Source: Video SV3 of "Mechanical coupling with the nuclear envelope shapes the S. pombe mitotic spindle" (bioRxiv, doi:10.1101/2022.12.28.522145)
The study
The authors film live fission yeast (S. pombe), which divide by closed mitosis inside an intact nuclear envelope, and use drugs, a gene deletion and laser ablation to study the mechanical relationship between the mitotic spindle and the nuclear envelope.

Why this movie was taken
It shows a mitotic spindle in a cell treated with cerulenin, a fatty acid synthesis inhibitor that prevents phospholipids from being added to the nuclear envelope (0.3-1 mM for 1-4 h before imaging). As far as the text indicates, nothing is ablated in this movie. Strain MWE2 expresses GFP-Atb2 (tubulin), shown in cyan; the nuclear envelope is not labelled. Single panel, spinning disk confocal, room temperature (about 22 °C). The printed clock (min:sec) runs from 00:10 to 13:50, about 10 s per frame judging from the clock and frame count. The scale bar is unlabelled in the movie, but is 2 µm in the matching figure.

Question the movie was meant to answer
How do the length and shape of the spindle behave over time in a cerulenin-treated cell?

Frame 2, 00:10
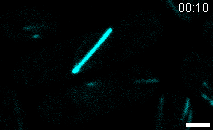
The spindle of a fission yeast cell pushes its two poles apart inside a nucleus that never opens. GFP-Atb2 marks its microtubules, which run from spindle pole bodies embedded in the nuclear envelope and overlap, antiparallel, at the midzone. Work elsewhere shows that in anaphase B, kinesins, chiefly the kinesin-5 Cut7 and kinesin-6 Klp9, slide these microtubules apart while their plus ends grow, and crosslinkers such as Ase1 hold the bundle together. The round nucleus must become a dumbbell, which needs more surface at nearly constant volume, so membrane has to be added. Cerulenin limits that supply, and the movie asks whether a spindle pushing against an envelope that cannot expand stalls, bends or keeps elongating.

Here the spindle is already a single, straight bundle about 4.7 µm long (taking the bar as 2 µm), longer than a typical interphase nucleus, roughly 2.5-3 µm across. It has therefore probably entered early anaphase B and is already stretching the unlabelled envelope. Its straightness shows no buckling so far. It lies oblique to the cell's faintly visible long axis, and the dim haze around it is probably unpolymerised tubulin in the nucleus. Neighbouring cells hold only faint microtubule bundles, consistent with interphase arrays.

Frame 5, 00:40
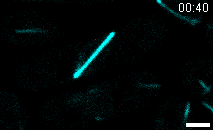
The spindle remains a stiff, straight rod and lengthens little, if at all, over these 30 seconds. The poles go from about 4.7 to perhaps 4.8-4.9 µm apart, a gain close to measurement error. Untreated fission yeast spindles elongate at about 0.75 µm per minute in anaphase B (PMC6517423), which would add nearly 0.4 µm here, so this spindle may already be slow, but the interval is too short to tell slow sliding from a stall against the membrane. The whole field drifts, so the spindle's displacement is not pole movement.

The lack of bending suggests that any compressive load from the envelope is still below what this crosslinked bundle can bear. A faint wisp diverges from one pole back toward the nuclear interior at 00:30 and is still there, more diffuse, at 00:40, possibly a short-lived nuclear microtubule that escaped the bundle. Neighbouring cells' interphase microtubules shift, appear and fade within tens of seconds, while the spindle bundle persists, as expected of stabilised antiparallel microtubules.

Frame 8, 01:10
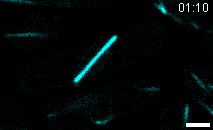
The spindle keeps elongating slowly and stays straight, so the envelope has neither stalled nor buckled it so far. The poles are now about 5.0 µm apart, up from about 4.9 µm at 00:40 and 4.7 µm at the start. Each step is near measurement error, but together they suggest roughly 0.3 µm per minute, so sliding has not stopped. That is less than half the pace of untreated spindles, about 0.75 µm per minute (PMC6517423), as expected if the envelope already resists, since cerulenin strongly slows elongation in other work (PMC9018073). The nucleus is presumably still finding surface for this, perhaps from membrane made before the drug acted or from slack in the envelope, but the unlabelled membrane leaves that open.

The wisp at one pole is still splayed from the bundle at 00:50, only a stub at 01:00 and gone by 01:10. That sequence suggests a microtubule shrinking back toward its pole, though it could have rejoined the bundle or left focus. It could also be a cytoplasmic microtubule lying along the envelope. The main bundle's straightness did not depend on it.

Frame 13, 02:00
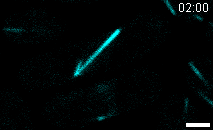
The spindle keeps elongating slowly and stays straight, while one of its poles puts out a new microtubule or thin bundle that does not join the main shaft. The poles are now about 5.2 µm apart, against 5.0 µm at 01:10. That is roughly 0.25 µm per minute, close to the earlier pace, so there is still no clear stall or buckling under envelope load.

The new fibre is a thickening at the pole by 01:30, a visible prong by 01:50 and about 1.3 µm long at 02:00, diverging by about 25°. A rise over 30-40 s fits plus-end growth from the spindle pole body, though peeling away from the bundle is possible. It points back alongside the spindle, so it could be nuclear or an astral microtubule following the envelope's outer face.

The half-spindle on that side dims, perhaps because it has fewer microtubules or is tilting out of focus; unchanged straightness argues against mechanical failure.

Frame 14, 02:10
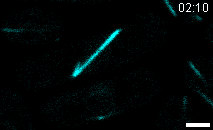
The spindle stays straight and its poles are perhaps 0.1 µm further apart. That is within error for one 10 s step, so it shows neither a change in sliding rate nor a stall against the envelope.

The half-spindle that had dimmed is brighter again and continuous with the midzone. Recovery this fast favours my focus or tilt explanation over a loss of microtubules from that half, and the bundle was probably intact throughout.

The side fibre persists at the same pole, still about 1.3 µm long and splayed by roughly the same angle. Its plus end has therefore not clearly grown or shrunk, while the signal where it meets the pole is stronger. That could mean more short microtubules at the pole, or simply better focus. A faint wisp also seems to extend just beyond this pole; it might be a short astral microtubule outside the nucleus, but it is too close to the noise to call.

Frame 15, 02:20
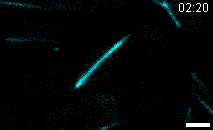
The spindle keeps its length and its straight shaft while both ends change their accessory microtubules. The bright bundle is about 5.3-5.4 µm long, so any gain since 02:10 is within error. Its middle sits roughly 0.1 µm off the line joining its ends, but the shaft has departed by as much in the opposite direction in the preceding frames, so this is no sign yet of compressive load from the envelope.

At the pole opposite the side fibre, a thin, dim extension now runs about 1 µm beyond the bright bundle, where only a short, faint tip stood before. Sliding could hardly move a pole that far in 10 s. It is more likely one or a few microtubules, probably astral ones growing from the cytoplasmic face of the spindle pole body, or already there and now in focus.

The side fibre is no longer a separate prong, leaving only a broadened flank near its pole. It has probably shortened or swung in against the bundle.

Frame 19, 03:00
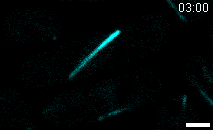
The spindle is still elongating slowly and has not buckled. Its poles are about 5.5-5.6 µm apart, against 5.3-5.4 µm at 02:20, so sliding still outpaces any resistance from the envelope, at the same pace of roughly 0.3 µm per minute as before. The shaft is straight from 02:30 to 02:50 and only about 0.1 µm off line at 03:00, which is within the earlier scatter and not yet evidence of growing compression.

The extension beyond one pole swings out of line with the shaft at 02:30, is a stub at 02:40 and has gone by 02:50. Pivoting and then shortening fits an astral microtubule depolymerising back to its spindle pole body, though it could have left focus.

The opposite pole loses its broad, bright flank, probably as side microtubules shrink, and its half-spindle dims while the other half brightens. As before, tilt through the focal plane is the likelier cause of this asymmetry, since the shaft remains continuous.

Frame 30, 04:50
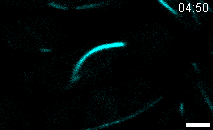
The spindle buckles: its poles stop separating and then move closer, while the bundle between them keeps its length. It is clearly bowed by 03:20 and bends steadily until about 04:10 with the poles still roughly 5.6 µm apart; they then close to about 5.2 µm by 04:50, when the shaft arches about 1.1 µm off the line joining its ends. Length along the curve is about 5.7-5.9 µm, against 5.5-5.6 µm at 03:00, so this is not spindle collapse. The bow already measures about 0.2 µm at 03:10, so buckling began within seconds of 03:00.

This fits midzone sliding pushing against an envelope that can no longer expand, so load exceeds what the bundle can bear straight. Force on astral microtubules could also contribute. Curvature becomes strongest between the midzone and the dimmer half, which may hold fewer microtubules, while the brighter half stays straighter. The bundle remains continuous, bent rather than broken.

Dim fibres splay at the fainter pole by 04:50, possibly astral microtubules; tilt there makes lengths minimum estimates.

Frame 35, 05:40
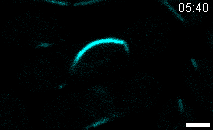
The spindle stays buckled, and the bend spreads along it. At 04:50 curvature was concentrated beside the dimmer half; by 05:40 the half that had stayed straight is arching too, making a smoother, continuous bow about 1 µm deep. This fits a crosslinked bundle bending as one elastic rod, with load shared along its length. The visible ends of the main shaft are about 4.6-4.8 µm apart, against roughly 5.2 µm. Its traced length also falls, but the fainter end fades out short of where its pole had been, so tilt may account for both changes; net elongation cannot be judged here.

At the brighter pole, a dim fibre appears by 05:10-05:20 and forms a clear hook about 0.8 µm long by 05:30, sharply angled from the shaft. Its dimness and abrupt angle suggest a few microtubules, perhaps astral ones following the envelope, though a bent spindle tip is possible. At the other pole the splayed fibres thin to a faint tail by 05:10. From 05:20 a small speck stays in focus beyond the faded end, roughly where the tail had reached, so it is probably part of an astral or other cytoplasmic microtubule and not the pole itself.

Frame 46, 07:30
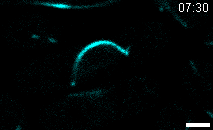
The buckled spindle keeps elongating, but the extra length goes into bending. From 05:40 to 07:30 the bow deepens from about 1 to 2 µm, while the poles stay roughly 5 µm apart. The speck beyond the faded end is gone by 06:10. From 06:40 the dimmer half sharpens into a pole-like spot close to where that pole was last seen at 04:50-05:00, probably coming into focus, so the apparent shortening at 05:40 was a tracing shortfall. Traced to that spot, the spindle is about 7 µm long, against 5.5-5.6 µm when nearly straight at 03:00. That averages about 0.3 µm per minute, the pre-buckling pace, though little is gained after 06:40. Midzone sliding has therefore probably continued while the envelope held the poles. Faint haze, probably nuclear tubulin, fills the concave side, as if the shaft bends along the edge of a still-rounded nucleus.

At the brighter pole, the hooked fibre lengthens to about 1.4 µm by 06:00, points outward by 06:20 and is short at 07:30. Pivoting or replacement by another microtubule favours astral fibres over a bent spindle tip.

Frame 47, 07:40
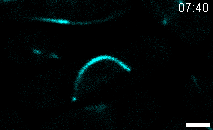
The spindle holds its buckled shape over this 10 s step. Its poles remain about 5.2 µm apart and the bow about 2 µm deep, so any further sliding is too small to detect. The shaft also does not spring back, so whatever load keeps it bent, probably the envelope resisting the poles, is sustained rather than a brief push. The whole field jumps together, neighbouring cells included, so the spindle's displacement is drift and not a force acting on it.

The short fibre at the brighter pole is no longer visible, leaving that spindle end clean. Its loss without any change in the bow suggests that this fibre was not what kept the shaft bent. It probably depolymerised, though it could have left focus. The opposite pole remains a compact spot joined to the arc by a faint stretch, which supports reading it as the spindle's true end. The haze on the concave side persists.

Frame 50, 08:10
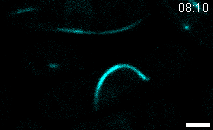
The spindle stays buckled and barely changes: its ends are still about 5.1-5.2 µm apart and the bow just over 2 µm deep. Any continued midzone sliding is below what 30 s can resolve, and the bundle neither relaxes nor breaks, so the load bending it persists. The curve flattens toward the brighter pole, as in an elastic rod compressed between ends that can pivot, so its spindle pole body probably acts more like a hinge in the envelope than a rigid clamp.

At the other pole, the compact spot disappears by 07:50, and the adjoining arm then brightens and reaches roughly where the spot had been. That supports a spindle about 7 µm long and argues against loss of that half. A neighbour's interphase bundle dims meanwhile, so a focus shift probably explains much of this, although the spot could also have been a short astral microtubule seen end-on. A faint tip at the brighter pole is too short to call new growth.

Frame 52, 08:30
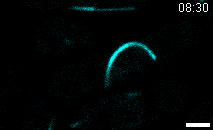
The spindle stays buckled, and its ends draw slightly closer while the bow remains a little over 2 µm deep. The visible ends are about 4.7 µm apart, against roughly 5 µm at 08:10, and the traced length is about 6.9 µm, within error of the 7 µm reported before. Nothing here shows new sliding; either the midzone motors have slowed or 20 s is too short to see their output.

Part of the narrowing is real rotation of the brighter arm, which now points more steeply back toward the nuclear interior, as expected if its pole swivels while the bundle is held bent. The rest is loss of the faint tip beyond that pole, gone by 08:30 and probably a short astral microtubule that shrank or left focus, and fading of the opposite end. Because that tip pointed outward, it exaggerated the flattening I described at 08:10, so the evidence for a hinge-like pole is weaker than I stated.

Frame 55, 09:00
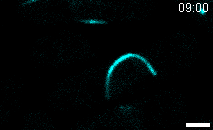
The spindle bends a little further, and its added depth again does not separate the poles. Between 08:30 and 09:00 its visible ends close from about 4.7 to 4.4 µm, while the bow deepens from about 2.2 to 2.5 µm. The traced length rises from about 6.9 to 7.2-7.3 µm, which fits slow midzone sliding against poles the envelope still restrains. However, the dimmer arm shows more clearly, and a neighbour's microtubule bundle appears much shorter by 09:00, so a focus shift could account for part of this gain.

Both arms now run fairly straight toward their ends, with most curvature in the brighter stretch between them, probably including the antiparallel overlap. A compressed rod with pivoting ends bends most near its middle even if that part is stiffest, so this partly revives the hinge-like pole idea without relying on the misleading tip. The bundle stays continuous, without a visible kink or break.

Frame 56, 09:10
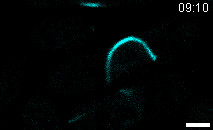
The spindle holds its buckled shape over this 10 s step: its ends remain about 4.3-4.4 µm apart and the bow about 2.5 µm deep, both within error of 09:00. Midzone sliding, if still running, adds too little to detect. The bundle stays continuous and does not spring back, so the bending load persists. Neighbouring cells shift by the same amount, so the spindle's displacement is drift.

The brighter pole ends in a slightly broader, blunter tip with a small outward nub. This could be one or a few short astral microtubules starting from the spindle pole body, but it is too small to call growth. The brightest stretch shortens on the side toward the dimmer arm. That would fit a shrinking antiparallel overlap, but the change is large for 10 s, and the dimmer arm fades too, so tilt or a focus change during the drift is more likely.

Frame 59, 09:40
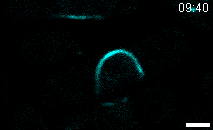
The spindle bends a little further while its ends draw closer, so the envelope still seems to hold the poles as the bundle folds. Between 09:10 and 09:40 the visible ends close from about 4.3 to 4.0 µm and the bow deepens from about 2.5 to 2.7 µm. The traced length, roughly 7.4-7.5 µm, changes within error; most of the reshaping is therefore bending, with at most slow midzone sliding.

The brighter arm does much of this, turning roughly 10° more steeply toward the concave side. That again fits a pole that can pivot in the envelope, although out-of-plane tilt could contribute.

The nub at this pole keeps changing, small at 09:20, splayed at 09:30 and a dim stub by 09:40. Such turnover suggests short astral microtubules, not growth of the main shaft. The brightest stretch remains short, about 1.7 µm; it may mark the antiparallel overlap, but intensity alone cannot show that it is shrinking.

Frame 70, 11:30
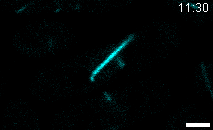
The buckled spindle fails, and the freed part springs straight. At 10:00 the brighter arm splays into two strands between the bright midzone and its pole, suggesting that crosslinks are giving way. By 10:10-10:20 that arm is dim and sharply bent, and a faint new fibre runs from its pole along the chord toward the other pole, perhaps microtubules swung free of the bundle. At 10:30 the rest is a straight shaft, and the weakened arm still touches it about 0.6 µm short of its tip, folded back at an acute angle. By 10:40 the arm has let go, leaving a shaft about 4.6 µm long and a V-shaped remnant whose corner is probably the detached pole.

The shaft's length matches the dimmer arm plus the bright stretch at 10:20, so the break was probably near the far edge of the overlap. Recoil within 10 s shows the bow was elastically loaded, supporting sustained compression between restrained poles. The nuclear haze does not disperse as the shaft straightens, so a gross rupture of the envelope is unlikely to have released it; loss of crosslinking or overlap could have triggered the break.

The remnant dims and shortens to about 0.8 µm by 11:30, as expected once its microtubules lose antiparallel partners. The shaft is then about 5 µm long, including a short bent tip that comes into view at its attached pole. Its free end has extended beyond the nuclear haze since 10:30. In other work, spindle ends without a pole body push out a narrow envelope tether (PMC1993828), so it is probably drawing the unlabelled envelope out, or piercing it.

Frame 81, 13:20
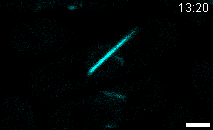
The broken spindle's main shaft persists and stays largely straight, now that it no longer pushes between two restrained poles. It lengthens little: from about 5.0 µm to about 5.1-5.3 µm by 13:20, no more than roughly 0.1 µm per minute and clearly slower than before breakage. A shaft that has lost one half-spindle should have few antiparallel partners left to slide, so slow plus-end growth could account for any gain. The free end becomes dimmer and more tapered, reaching beyond the nuclear haze, which stays compact. That fits a tether of envelope drawn out around a few microtubules, though the unlabelled envelope could also be pierced.

The detached remnant is still dynamic. It regrows into a hook about 2 µm long by 12:10, shrinks to a stub by 12:40 and is a dim fibre of roughly 1 µm by 13:20. At 12:10-12:20 a second dim fibre appears on the other side of the shaft, in line with the hook's inner arm, as if one of its microtubules crosses the nucleus. Such turnover suggests that its pole still nucleates dynamic microtubules, though focus may contribute.

At the shaft's attached pole, the bent tip becomes a compact spot, then disappears by 12:50-13:00 without the shaft recoiling. It was probably a short astral microtubule, or a spindle pole body that left focus.

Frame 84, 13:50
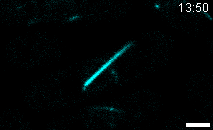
The broken spindle ends the movie as a straight, persistent shaft with no measurable elongation over these 30 seconds. It stays about 5.2-5.5 µm long, and at the slow pace since breakage a gain of about 0.05 µm would be invisible, so this cannot separate a stall from continued slow growth. Its free end still tapers beyond the nuclear haze, probably because fewer microtubules reach that far.

At the attached pole, a short bent tip returns by 13:40 and is a small spot just off the bright shaft at 13:50. A spindle pole body or its short microtubules therefore probably remained there, and the disappearance by 13:00 was more likely a focus change or brief shrinkage than loss of the pole. The detached remnant swings to a steeper angle and fades, still about 1 µm long.

Overall, this cerulenin-treated spindle elongated, buckled, broke and straightened. That fits motor-driven sliding against an envelope short of membrane, but one cell without a membrane marker cannot prove it.

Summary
In fission yeast's closed mitosis, antiparallel microtubules overlap at the spindle midzone. Work elsewhere shows that kinesins slide them apart and crosslinkers bundle them, while the nuclear envelope must gain surface. Cerulenin limits that membrane supply. Here the GFP-Atb2 spindle stayed essentially straight while it lengthened from about 4.7 µm (00:10) to 5.5-5.6 µm (03:00), roughly 0.3 µm per minute. By 03:20 it was clearly bowed. Pole separation then stopped increasing and fell, while length along the curve rose to about 7 µm (07:30) and perhaps 7.2-7.4 µm (09:40-09:50). By then the visible ends were about 4 µm apart and the bow 2.5-2.7 µm deep. Sliding therefore probably continued while the envelope held the poles. One arm splayed at 10:00; between 10:20 and 10:30 the rest sprang straight, and by 10:40 the weakened arm had let go, leaving a shaft of about 4.6 µm beside a detached remnant. The shaft lengthened little after 11:20, ending at about 5.2-5.5 µm, while the remnant regrew, shrank and faded.

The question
The movie answers this clearly for one cell's spindle shape and length, but only partly for the cause. The spindle keeps elongating after its poles stop separating, so the added length goes into a deepening bow (straight at 00:10 and 02:50, bowed at 03:20, arched at 07:30, deeper at 09:10). It then breaks and recoils straight (10:00 to 10:40; straight at 13:50). This fits compression by an envelope that cannot expand. In other movies of the same study, a bent spindle cut by laser straightens within seconds, and a bent spindle straightens as a labelled nucleus loses its contents after being hit, both as expected for such compression. However, the envelope is unlabelled here, no untreated cell is shown, and cerulenin could act in other ways. Single-plane tilt and fading ends make the lengths approximate, especially the late gains.

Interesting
First, the spindle lengthened at roughly 0.3 µm per minute both before buckling and, on average, from 03:00 to 07:30. That is under half the untreated rate of about 0.75 µm per minute (PMC6517423), and cerulenin strongly slows elongation in other work (PMC9018073), so the load may already have been slowing sliding while the shaft was straight, with buckling adding little further. I am moderately unsure, because gains were uneven and tilt matters. Bleach marks on the microtubules, tracked in 3D with labelled poles, would separate sliding from growth.

Second, the bundle probably failed near the edge of the midzone overlap, after splaying, and recoiled within about 10 s while the nuclear haze persisted. Crosslinking may be weakest there, or sliding may have used up the overlap, which can break spindles when growth does not keep pace (PMC9018073). Recoil is fairly certain; the site is less so. Imaging Ase1 or Klp9 with tubulin, or altering Ase1 levels, would test it.

Third, the detached remnant regrew to about 2 µm by 12:10, while the shaft's free end extended beyond the nuclear haze. A separated pole may still nucleate microtubules. The free end may be drawing out an envelope tether, as spindle ends lacking a pole body do elsewhere (PMC1993828), or piercing the envelope. Both are tentative. Labelling spindle pole bodies, the envelope and a soluble nuclear protein would show which occurs.

